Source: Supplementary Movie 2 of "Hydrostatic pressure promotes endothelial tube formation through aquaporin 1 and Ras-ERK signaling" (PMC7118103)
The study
The authors expose cultured human umbilical vein endothelial cells (HUVECs) to a hydrostatic pressure of +50 mmHg, chosen to match the average rise in blood pressure during exercise, and study how the cells sense and respond to it.

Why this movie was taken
It is the pressure condition, without inhibitor or solvent, of a live-imaging experiment on cell morphology; a separate movie shows the control condition (0 mmHg). HUVECs were grown to high confluence on gelatin-coated glass-bottom dishes, kept in serum-free medium for 3 h before imaging, and filmed in a custom-made pressure chamber on a microscope. Single panel, phase contrast, no fluorescent marker. One frame every 15 s; the printed clock runs from -60 to 600 s. Filming starts 1 min before pressure is applied, so pressure should begin at about 0 s on the clock (inferred). Scale bar (white, bottom left) 50 µm.

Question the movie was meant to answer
Does the morphology of the cells, including the area they cover, change after pressure is applied, and if so, how and when?

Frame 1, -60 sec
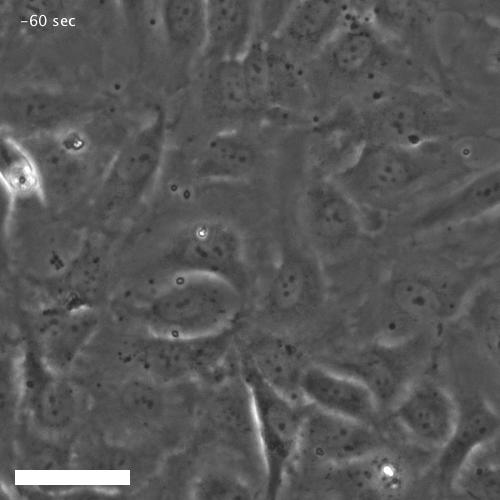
This is a confluent sheet of umbilical vein endothelial cells, the cell type that lines vessels and separates blood from tissue. In such sheets generally, VE-cadherin junctions couple neighbours, integrin adhesions hold cells to the substrate (here gelatin), and actomyosin tension balanced against both sets cell shape. Cell volume depends on water and ion movement across the membrane. The experiment will add 50 mmHg, about 6.7 kPa. Pressure acting equally from all sides should barely compress a water-filled cell, so a sizeable change in shape or area would probably mean that the cells sensed the load and responded, through contraction or water flux for instance, although chamber deformation or a focus shift must be excluded.

One minute before the expected onset, the monolayer looks spread and at rest. Most cells are so thin that their borders barely show, while their oval nuclei, with dark nucleoli, and scattered granules stand out. Phase halos, which mark steep changes in thickness, edge a minority of taller cells: an oval cell below the centre, spindle-shaped cells lower down, and a very bright, retracted cell at the left margin, possibly stressed or dying. No wide cell-free gaps are obvious, but phase contrast cannot show whether the junctions are sealed. These already thick cells are the baseline for judging any later retraction.

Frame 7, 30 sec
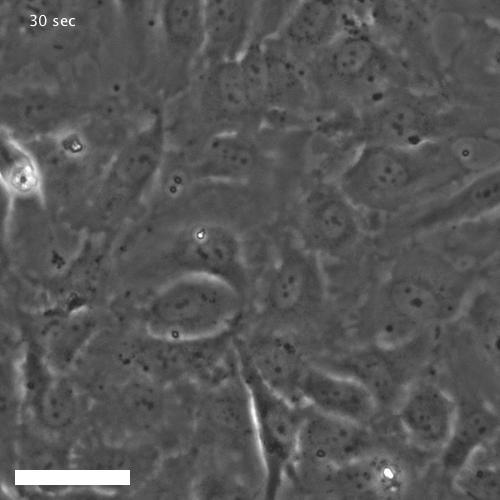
The monolayer keeps its spread form through the expected onset, but it changes abruptly between 0 and 15 s, faster than in any other interval so far. Cell borders gain contrast in one step and the sheet shifts together by about 0.3 µm. Superimposed local displacements are small, about 0.15 µm, and movement then returns to its earlier pace. In the minute before onset the sheet was not fully at rest: it drifted by about 0.25 µm, and a nucleus in the upper right moved about 0.8 µm. Adhesions and junctions still appear to hold, since the oval cell keeps its footprint and no gaps open.

The border around the large right-hand cell sharpens, as do a ridge beside a central nucleus and the beaded margins of the lower spindle-shaped cells. So brief and synchronous a step most likely marks pressurisation flexing the dish or shifting focus. The paper's other two pressurised movies show a similar step, even with water flux blocked by HgCl2, and its untreated 0 mmHg movie does not. Water loss or rising actomyosin tension could begin this soon, well before new gene expression, but the step itself is weak evidence for either. Later, sustained inward movement of borders would be better evidence; bulk compression of the cells is not evident.

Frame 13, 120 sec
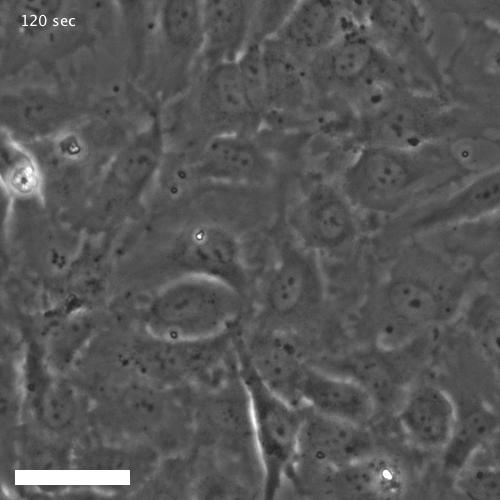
The monolayer is still spread two minutes after the expected onset, while individual margins draw in and gain relief. The border of the large right-hand cell facing the centre has pulled in by about 2 µm relative to its own nucleus, so its pointed corner is blunting. Just above it, scattered dark material is gathering where several cells meet, perhaps folded membrane or organelles. The cell in the upper right is travelling toward that place, its nucleus having moved about 1 µm since 30 s, whereas most nuclei shift together by half a micrometre or so. The rounded cell at lower right has a more continuous bright rim, and the oval cell nearly keeps its footprint. No sizeable cell-free gap opens.

A slow, uneven change at margins fits local retraction better than instantaneous elastic squeezing. Actomyosin pulling on weakly held edges, or water leaving the cells, could produce it, and phase contrast cannot separate them. The upper right nucleus was already moving this fast before onset, and average local movement across the sheet is no faster than then, so pressure need not be the cause. A substantial loss of covered area is not established.

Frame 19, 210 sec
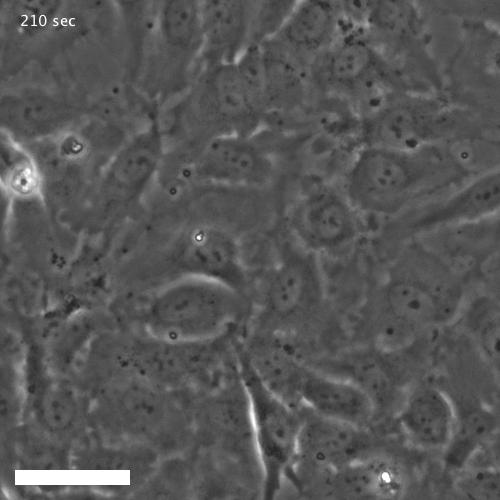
Individual cells continue to draw in slowly while the sheet as a whole stays anchored. The large right-hand cell's border facing the centre has retracted by about another 2 µm, and the neighbour just below and to its left darkens around its nucleus, with its margin becoming ragged. In the upper left, a pale wedge becomes more distinct beside the pointed tip of an elongated cell, as if its flank were withdrawing from the next cell, and a second pale patch opens just above it. The upper right nucleus moves on toward the gathering dark material, while most others share a drift of about half a micrometre. The oval cell keeps its footprint, but the halo along its lower flank fades as a dark spot forms at its end nearest the spindle-shaped cell, so that flank is probably becoming less steep. The bright retracted cell changes little.

Progressive, local movement of borders supports retraction over simple compression, and focus drift alone would not easily explain it. Actomyosin tension could draw the least firmly held margins toward the cell body, and water loss could contribute. The pale areas may still be covered by very thin lamellae, so junction opening and a large fall in covered area remain unproven.

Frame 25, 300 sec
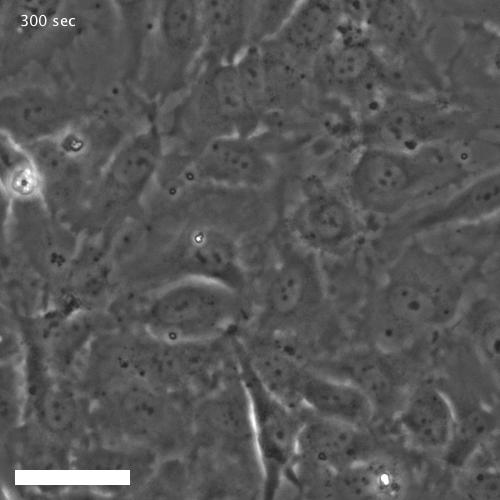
Retraction continues at a slow pace and remains local, with no sudden collapse of the sheet. The large right-hand cell's border facing the centre is already slowing, drawing in by only about 0.5 to 1 µm more. The body of its neighbour below and to the left stands out more sharply, with dark granules along its scalloped margin. Such scalloping could arise if scattered adhesions hold while the membrane between them is pulled in. Near the upper right corner, a smooth pale patch becomes better outlined, probably as margins withdraw from it, though a thin lamella may still cover it. The upper right nucleus moves nearly another micrometre toward the dark ridge.

The oval cell now takes part: its upper, taller flank draws in by about 0.5 µm relative to its nucleus, and a dark knob forms at its end nearest the spindle-shaped cell, where tension between the two could be concentrated. Left of the oval cell, a compact dark patch that had gathered earlier loosens into dispersed granules, consistent with organelle movement or a flattening fold. Contraction, water loss or both could explain the retraction. Spontaneous movement could too: in the paper's 0 mmHg movie, cells also withdraw locally, leaving pale areas and dark folds.

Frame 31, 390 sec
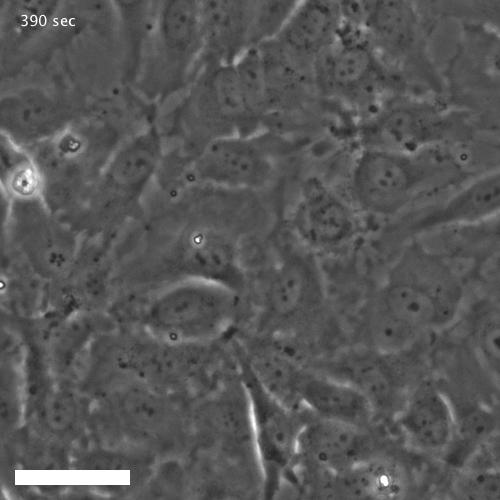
Retraction remains slow and confined to certain cells, while the sheet stays anchored. The large right-hand cell's border facing the centre shifts inward by only about 0.5 µm, close to its end point. Its scalloped neighbour below and to the left darkens and stands out more, with a more angular upper corner, as expected if its cytoplasm is gathering around the nucleus. Above them, the dark clumps where several cells meet thicken into separate lobes of a ridge, and the nucleus in the upper right moves about another 1 µm toward it, so the tissue between is probably shortening and folding. Farther down on the right, a cell with a prominent nucleolus gains a clearer body outline, and small pale areas sharpen beside it, so thinning or withdrawal may involve more cells.

This convergence, with no rebound, would fit sustained actomyosin tension working against adhesions that yield slowly. Water loss could also shrink cells, and darkening in phase contrast does not separate thickening from concentration of the contents. Most nuclei still drift together by less than a micrometre, the oval cell's taller flank draws in slightly, and the bright retracted cell hardly changes. No clear gap opens, so any fall in covered area is probably still small.

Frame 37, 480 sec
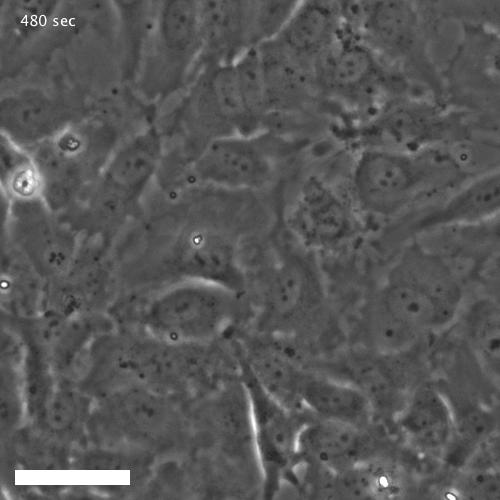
The retraction is becoming more restricted, while the sheet stays anchored. The large right-hand cell's border facing the centre now barely moves, and the slow drift shared by the whole sheet has nearly stopped, perhaps because inward pull is approaching balance with adhesion. The scalloped cell below and to the large cell's left still changes: its body looks more triangular and granular, and its ragged margin stands out more sharply. Its cytoplasm is probably still gathering around the nucleus while scattered adhesions hold the edge. Above, the lobes of the dark ridge lengthen until they nearly join, and the upper right nucleus moves almost another 1 µm toward them, so convergence there has not ended.

Beside the foot of the lower spindle-shaped cell, small pale areas become markedly brighter and better outlined, consistent with local thinning or withdrawal. The oval cell's taller flank draws in by perhaps another 0.4 µm, and the bright retracted cell keeps its footprint. The nucleoli of a large cell on the lower right keep their size and contrast, so its nucleus shows no sign of shrinking. With no visible re-spreading, the shape change appears sustained, but any further loss of covered area is small, and pale areas may still hold thin lamellae.

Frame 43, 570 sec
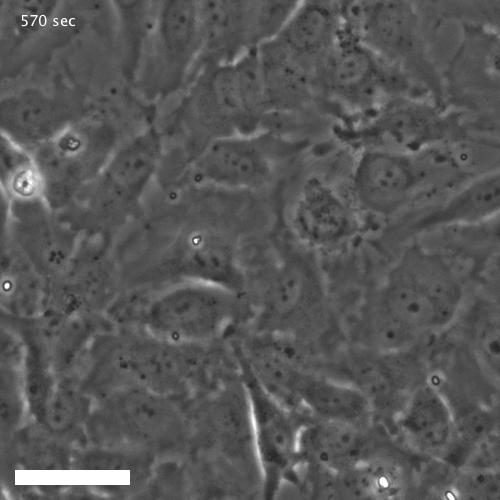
The scalloped cell right of centre keeps compacting while most of the sheet holds still, so retraction has narrowed to a few cells rather than ended. Its granular body grows more contrasted and keeps its angular upper corner. On the side facing the centre the dark contents draw in by perhaps 1 to 3 µm along part of the margin, leaving a broader, brighter rim whose outer edge scarcely moves. Cytoplasm is probably gathering around the nucleus while the thin periphery stays attached. Just above, the dark ridge, already nearly continuous, closes into a single bar, probably a membrane fold or gathered organelles at cell margins. The upper right nucleus still creeps toward it, by about 0.5 µm.

The neighbouring large cell's border barely moves, and the oval and bright retracted cells keep their footprints. Nothing clearly re-spreads nearly ten minutes into pressure, so the contracted state is sustained. Actomyosin could pull the contents inward, but uneven water loss from a cell held at its edge might look similar. No clear gap opens, so the loss of covered area remains modest; the small ring appearing over a lower-right cell is drifting debris, not a bleb.

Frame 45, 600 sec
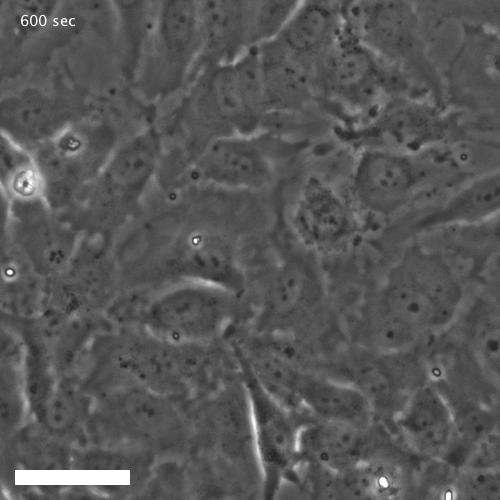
The monolayer holds its partly contracted state over this last half minute. The scalloped cell right of centre stays compact and granular, with its rim where it was, and the large cell beside it neither retracts further nor re-spreads. The oval cell and the nuclei, including the one in the upper right that had been travelling, keep their positions, and no clear gap opens. The rings and bright specks that shift are loose particles above the cells, not cell movement.

Ten minutes into pressure, the visible response has been slow, uneven and not reversed: a few margins drew in by several micrometres while adhesions kept the sheet anchored. Actomyosin contraction, or water leaving through membrane channels such as aquaporins, could each shrink cells, unevenly if their adhesions differ; this movie measures neither force nor volume. Blocking myosin or water channels separately would help distinguish them. Because cells in the paper's 0 mmHg movie also retract locally, one field under pressure cannot show how much of this retraction the pressure caused.

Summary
Umbilical vein endothelial cells form a thin barrier. Generally, cell junctions and substrate adhesions hold them spread against actomyosin tension, while water and ion transport sets their volume. At -60 s most margins here were too thin to see clearly. Between 0 and 15 s borders sharpened in one synchronous step, probably as pressurisation flexed the dish or shifted focus. Local retraction followed. The large right-hand cell lost about 5 to 6 µm at the corner facing the centre, mostly between 30 and 300 s, and stopped by about 390 s. Its neighbour became scalloped by 210 to 300 s, then compact and granular. The oval cell narrowed by 1 to 2 µm. A cell in the upper right moved about 6 µm, beginning before onset, toward a dark ridge forming where several cells meet. The sheet stayed anchored and nothing clearly re-spread.

Because 50 mmHg barely compresses water, the slow, uneven changes are unlikely to be elastic squeezing. Water efflux, perhaps through aquaporins, could shrink cells, and actomyosin could pull margins in. Both may act, and the movie cannot separate them.

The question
Partly. Morphology changes after the expected pressure onset: thin margins gain relief, some cells retract by a few micrometres, and one becomes compact. Comparing -60 with 120 s shows the early change; 300 and 480 s show progression, and 600 s shows that it persists. Covered area appears to fall modestly in some cells, but the overall spacing of features across the sheet shrinks by well under 1%. Small pale areas beside the foot of the lower spindle-shaped cell open gradually from about 1 min and are brightest near 500 to 550 s; thin lamellae may remain there, so neither area loss nor junction opening is proven.

Attribution to pressure is weak from this field alone. Apart from the step at onset, average local movement was no faster after onset than in the minute before. In the paper's 0 mmHg movie borders also sharpen, and one dark fold travels about 14 µm as a pale area opens behind it. Local movement is somewhat greater here than in that control, but it already was before pressure. Cell outlines measured in many fields would be needed.

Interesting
First, neighbouring cells respond very differently: the scalloped cell compacts while the bright retracted cell hardly changes. The difference is clear, its cause is not. Adhesion strength, water-channel abundance or prior stress could set sensitivity. Staining the same cells afterwards for vinculin, VE-cadherin and aquaporin-1 could test this.

Second, the scalloped cell turns granular and its nucleus is obscured by 480 to 600 s, while the dark clumps above it grow from the first minute into a ridge that is nearly continuous by 480 s and toward which the upper right cell moves. Excess membrane may be folding as cells converge, though gathered organelles or early cell death are possible. I am confident of the change, less of its meaning; a similar dark fold forms without pressure in the control. A membrane dye, an actin reporter and a viability dye, with pressure release to test recovery, would help.

Third, the step between 0 and 15 s also appears in the paper's pressurised movie with HgCl2, meant to block water flux, so it probably does not report water efflux. Cells in that movie barely moved even before pressure. Mercury may therefore suppress motility in general, and the lack of retraction there would not by itself show that water flux drives it. That is one movie, so my confidence is moderate. A focus-locked repeat with aquaporin-1 knockdown would be a cleaner test.

